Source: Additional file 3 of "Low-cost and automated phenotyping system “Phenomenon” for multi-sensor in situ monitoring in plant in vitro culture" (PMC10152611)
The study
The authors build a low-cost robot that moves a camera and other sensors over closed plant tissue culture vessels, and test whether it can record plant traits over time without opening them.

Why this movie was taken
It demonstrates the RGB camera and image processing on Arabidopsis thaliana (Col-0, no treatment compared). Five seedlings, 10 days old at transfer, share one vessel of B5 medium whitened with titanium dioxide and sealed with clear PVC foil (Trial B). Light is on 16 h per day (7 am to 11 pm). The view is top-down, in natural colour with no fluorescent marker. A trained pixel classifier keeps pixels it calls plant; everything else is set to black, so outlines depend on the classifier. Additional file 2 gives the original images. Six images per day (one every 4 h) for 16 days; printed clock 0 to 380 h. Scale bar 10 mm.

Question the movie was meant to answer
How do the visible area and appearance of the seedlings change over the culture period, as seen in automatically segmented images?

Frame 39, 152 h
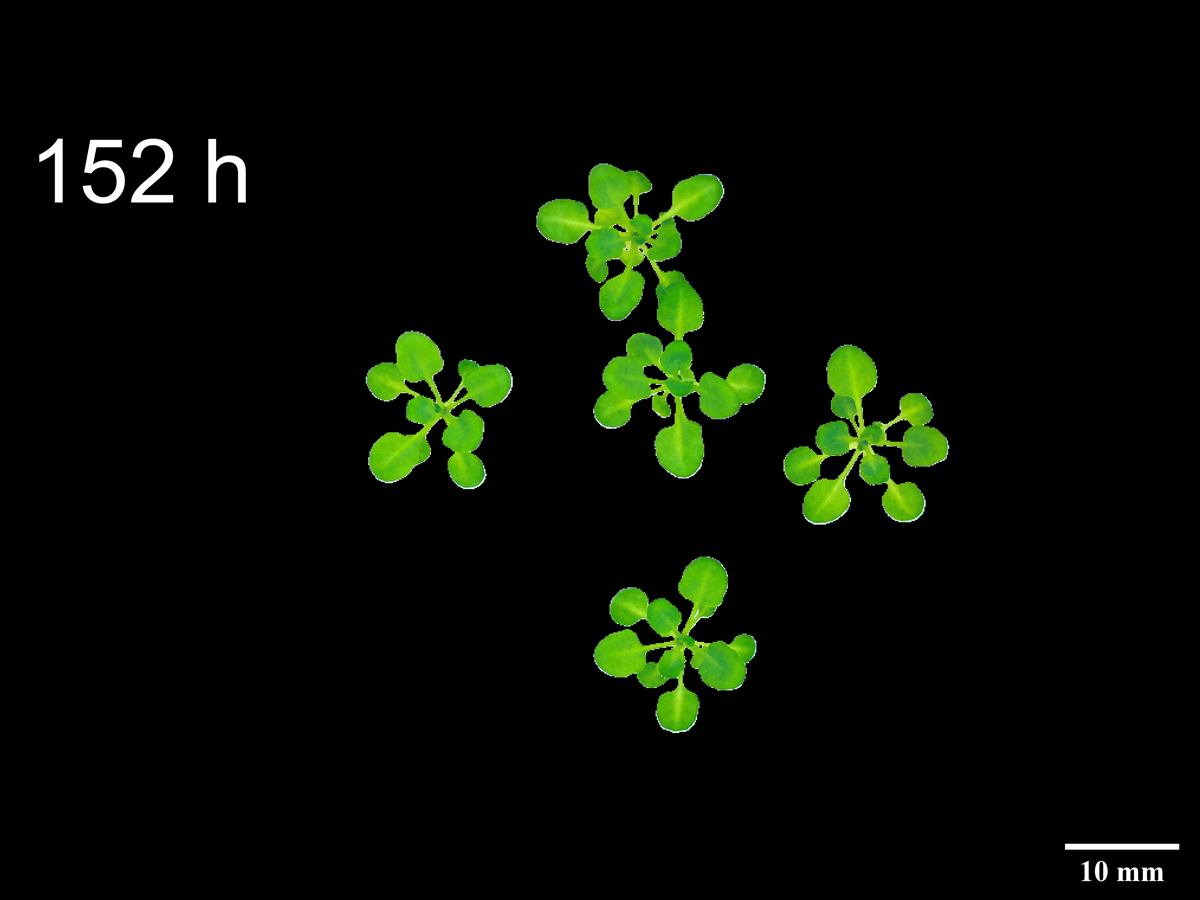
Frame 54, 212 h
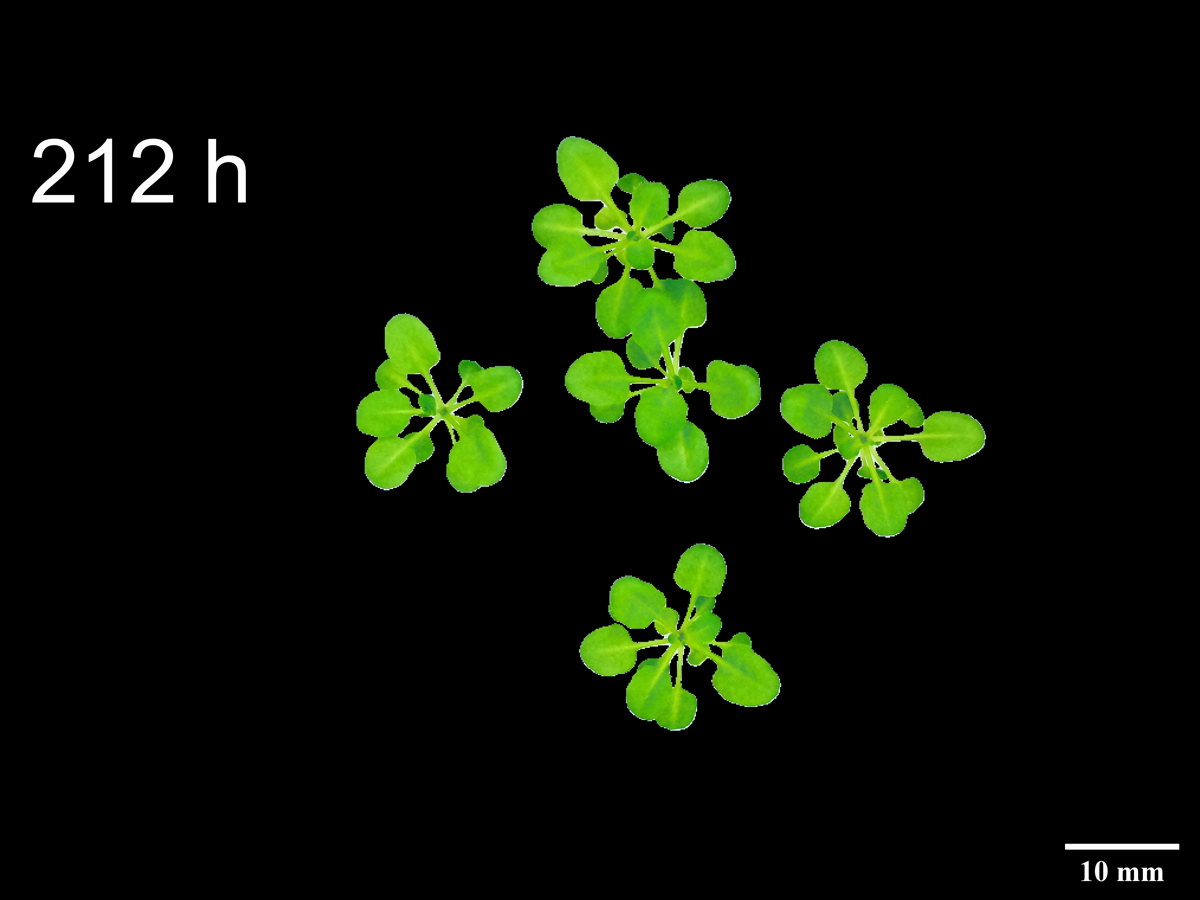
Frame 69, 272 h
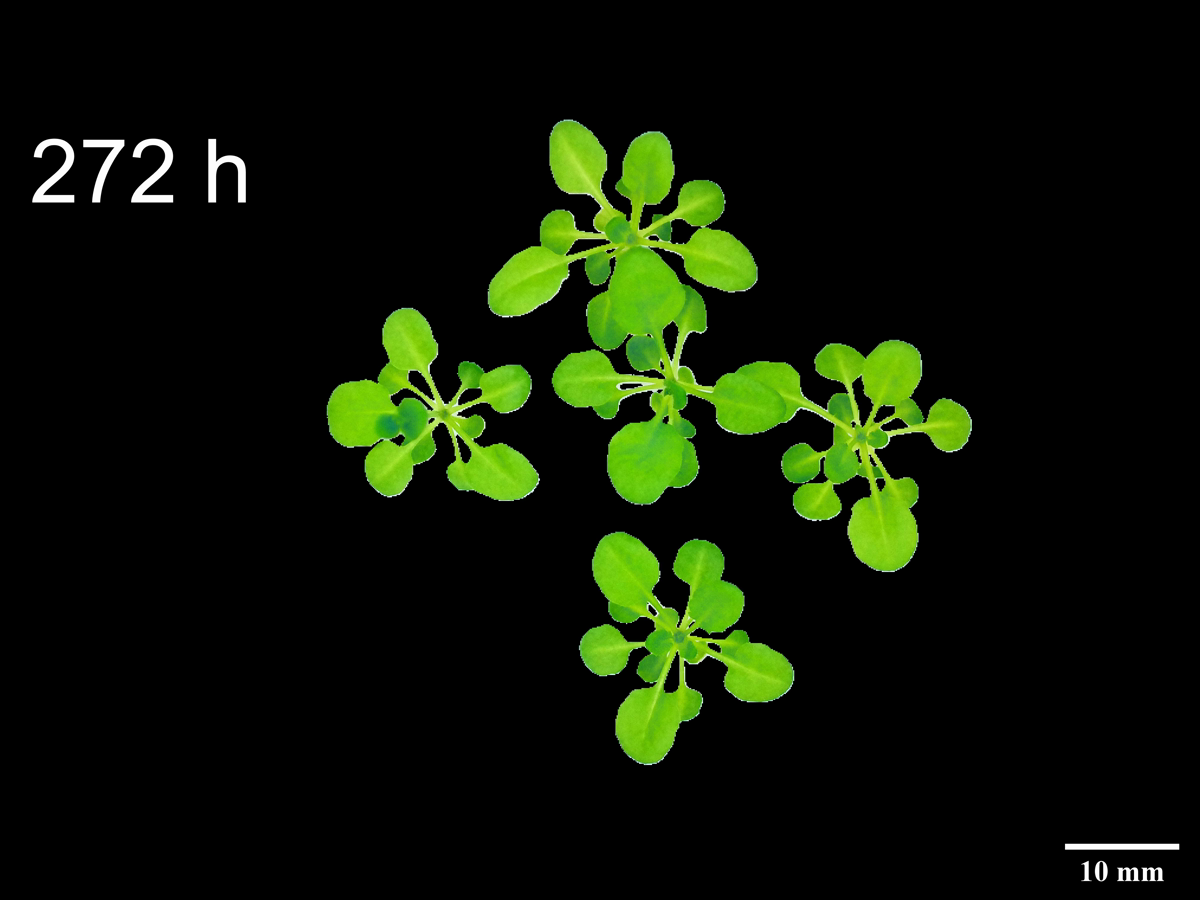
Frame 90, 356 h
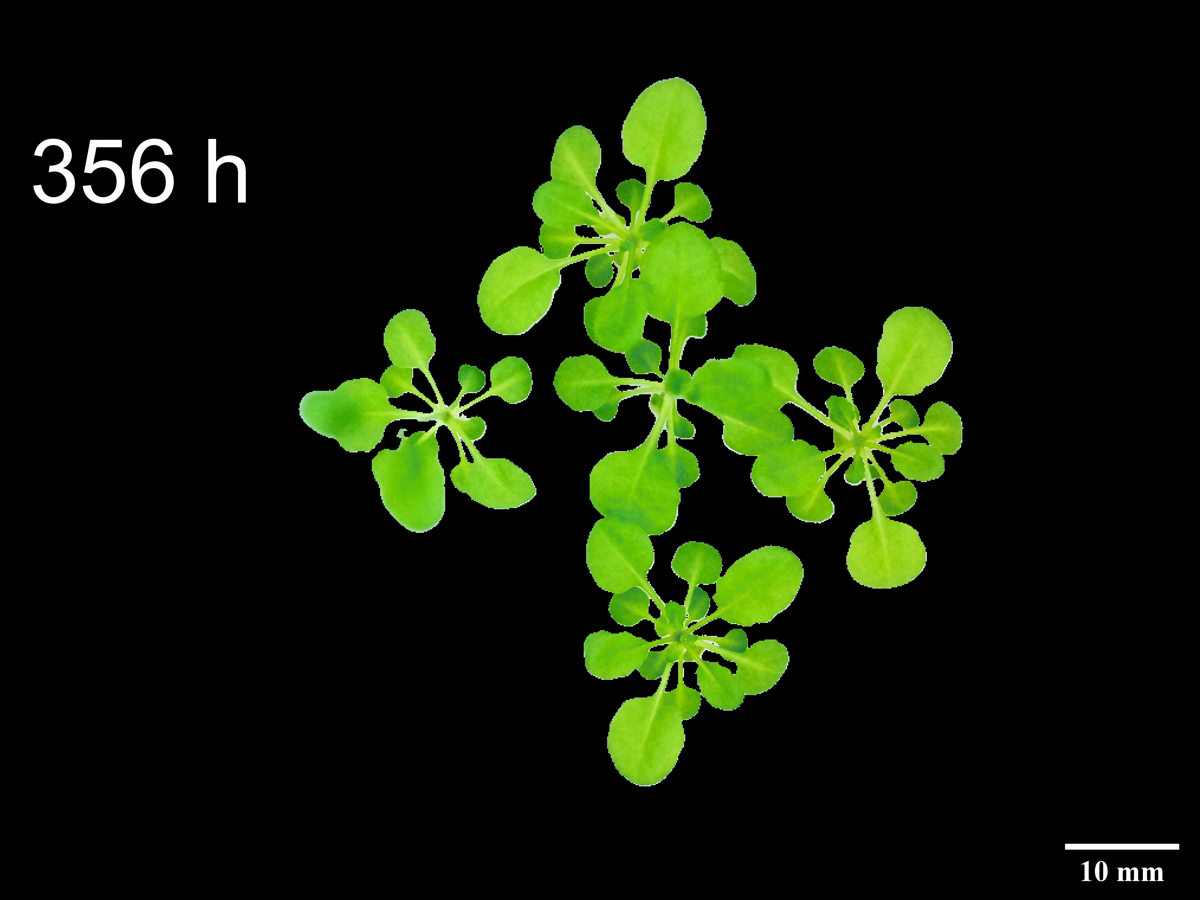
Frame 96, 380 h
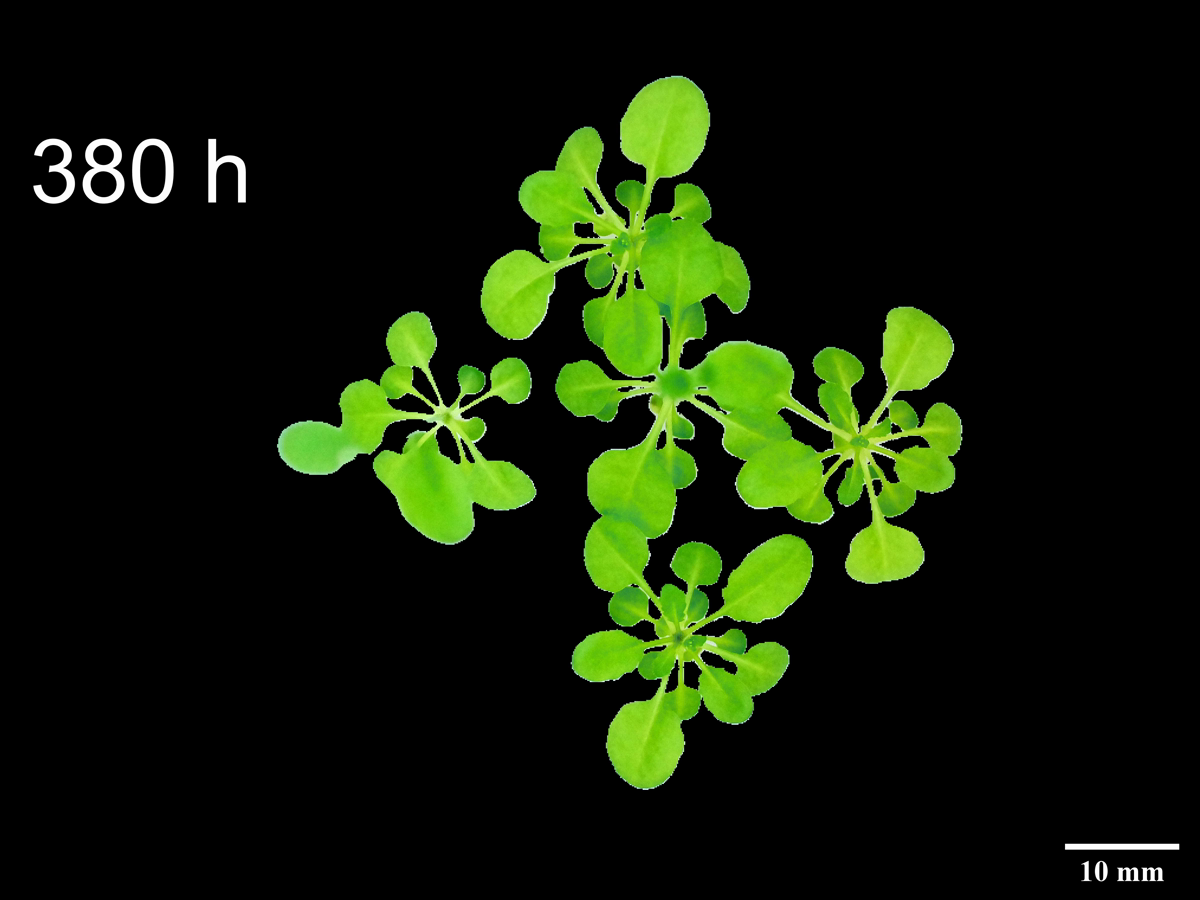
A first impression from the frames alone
Large expanded blades become short and blunt-ended late in culture. Seen: at about 312-336 h both blades are full ovals or rounds. By 368-380 h the one toward the scale-bar edge is clearly shorter, broad and almost flat-ended, and the other has a truncated tip. The change builds over several frames, is present in the light, and does not reverse at 380 h, so it differs from the daily foreshortening. The earlier note that mature blades barely change misses this. Inference: the blade tips are curling down (epinasty) or meeting a surface. Ethylene or high humidity in a sealed vessel, or ageing, could cause it. Established: ethylene can cause leaf epinasty. Tissue loss is unlikely because outlines stay smooth and green, but classifier clipping of a changed tip is possible.

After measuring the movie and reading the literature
Some mature leaves shorten from the tip end
In one sealed culture jar, 4 of 9 followed Arabidopsis leaf blades became short and blunt seen from above without narrowing, mostly in daytime steps, probably because their outer halves bent downward.

Two tests this claim needs could not be run: tip height in this vessel, and a second vessel. So the shape change is seen; downward bending and its cause are inferred.

The two largest blades of the right-hand rosette do become short and blunt. The unsegmented movie shows the same outlines at the same frames, so the classifier did not remove the tips. Measured from small teeth near the blade base, the lower blade fell from 66 to 38 px between 312 and 380 h while the teeth stayed 64-71 px apart; the upper fell from about 70 to 50 px, with drifting landmarks. Losing outer length but no width fits an outer half bent out of the image plane. I infer down, because leaves rising towards this camera blur and these tips stay sharp.

The change is not separate from the daily rhythm. After 312 h both blades shortened by 316 h and were back to full length by the next morning (332 h). The lower blade then lost 17 px by 340 h and did not recover, and more on the following day. The upper lost 8 px, partly recovered, then lost 18 px a day later and stayed short. An earlier-formed blade of the same rosette lost length in three daytime steps, with flat nights, and then stopped. It showed no reversible stage in the frames measured.

In all, 4 of 9 blades followed did this, in 2 of 4 rosettes; the west case is partly by eye. Three north blades are ambiguous, and two large south blades lengthened instead. The order fits leaf age in three of three east blades, but ages were not matched between rosettes. Gas in the vessel alone is therefore not sufficient, though gas acting on older leaves is open. Contact with the medium also remains possible. No visible bolt was needed.

The source paper plots total area and its daily rhythm for this vessel (Fig. 7); I found no mention of blade bending in the passages read. The depth figure is from another trial. The nearest opened paper separates petiole and lamina movement in Arabidopsis; what is left is lasting, single-blade shortening.

Verdict: real in this vessel, modest, and probably ordinary curling of maturing leaves. Its practical use is a caution: projected area can understate the area of mature leaves. A side camera, or tip-height scans in vented and sealed vessels, would separate ageing, contact and gas.

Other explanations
1. Classifier clipping: excluded by the originals. Tissue loss: under 3%; no damaged edge.
2. Petiole tilt alone: about 5% for the two flagged blades, since distal length shrinks and width and basal teeth hold. It could explain the north upper-left blade. A daytime ratio dip that recovers also occurs in other blades, so daily movement contributes.
3. Contact with the medium and buckling: 15-20%. For: the right blade stops at 39-41 px with no daily change. Against: tips are clear of the wall in plan view, no contact mark seen. Tip height unknown.
4. Ethylene or other vessel gas: about 15%, untested. Unaffected south blades in the same air mean gas alone is not sufficient, but gas acting on older leaves is still open. Ethylene was undetected in sealed Arabidopsis dishes of another design (PMC6529517).
5. Hyperhydricity: about 5%; leaves look opaque.
6. Bolting: not required, since the east rosette shows no visible bolt by 380 h while the west one does; a hidden floral transition is not excluded.

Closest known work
Nearest opened: PMC11213255 (passages): Arabidopsis petiole and lamina movement and elongation by Raspberry Pi imaging, with separate bending points. Same: lamina moves independently of petiole. Left as new: lasting loss of distal projected length in single maturing blades; none was reported in the passages read.
PMC10264670 (passages): tomato waterlogging epinasty with leaf age modelled; petiole angle, other species and stress.
PMC6529517 (passages): sealed Arabidopsis dishes, ethylene undetected; no leaf curling found.
PMC3830496 (passages): curled, thick, translucent hyperhydric leaves; differs in appearance.
PMC7649007 (passages): bolting and senescence genes; no curling found.
PMC3489599, PMC5678596: title and opening only; daily rosette growth and movement.
Downward curl of ageing rosette leaves is familiar from general knowledge (not tested against a paper); ten searches found no paper measuring it.

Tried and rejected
First segmentation script gave no output. Segmented lengths jump when a neighbour or petiole merges (lower blade at 79-84, 88, 90, 93; south NE before 85; right blade from 88), so landmarks replaced them for the flagged blades and merged values were dropped. The call-26 morning/afternoon ratios for the lower blade are affected by such merging and are not used. Automatic west-blade length failed except frame 94; the west top blade gave no result. The reader's claim that the change differs from the daily foreshortening is only partly right. In my first draft I wrote that both blades kept most of each later drop; the upper blade did not on the first day.

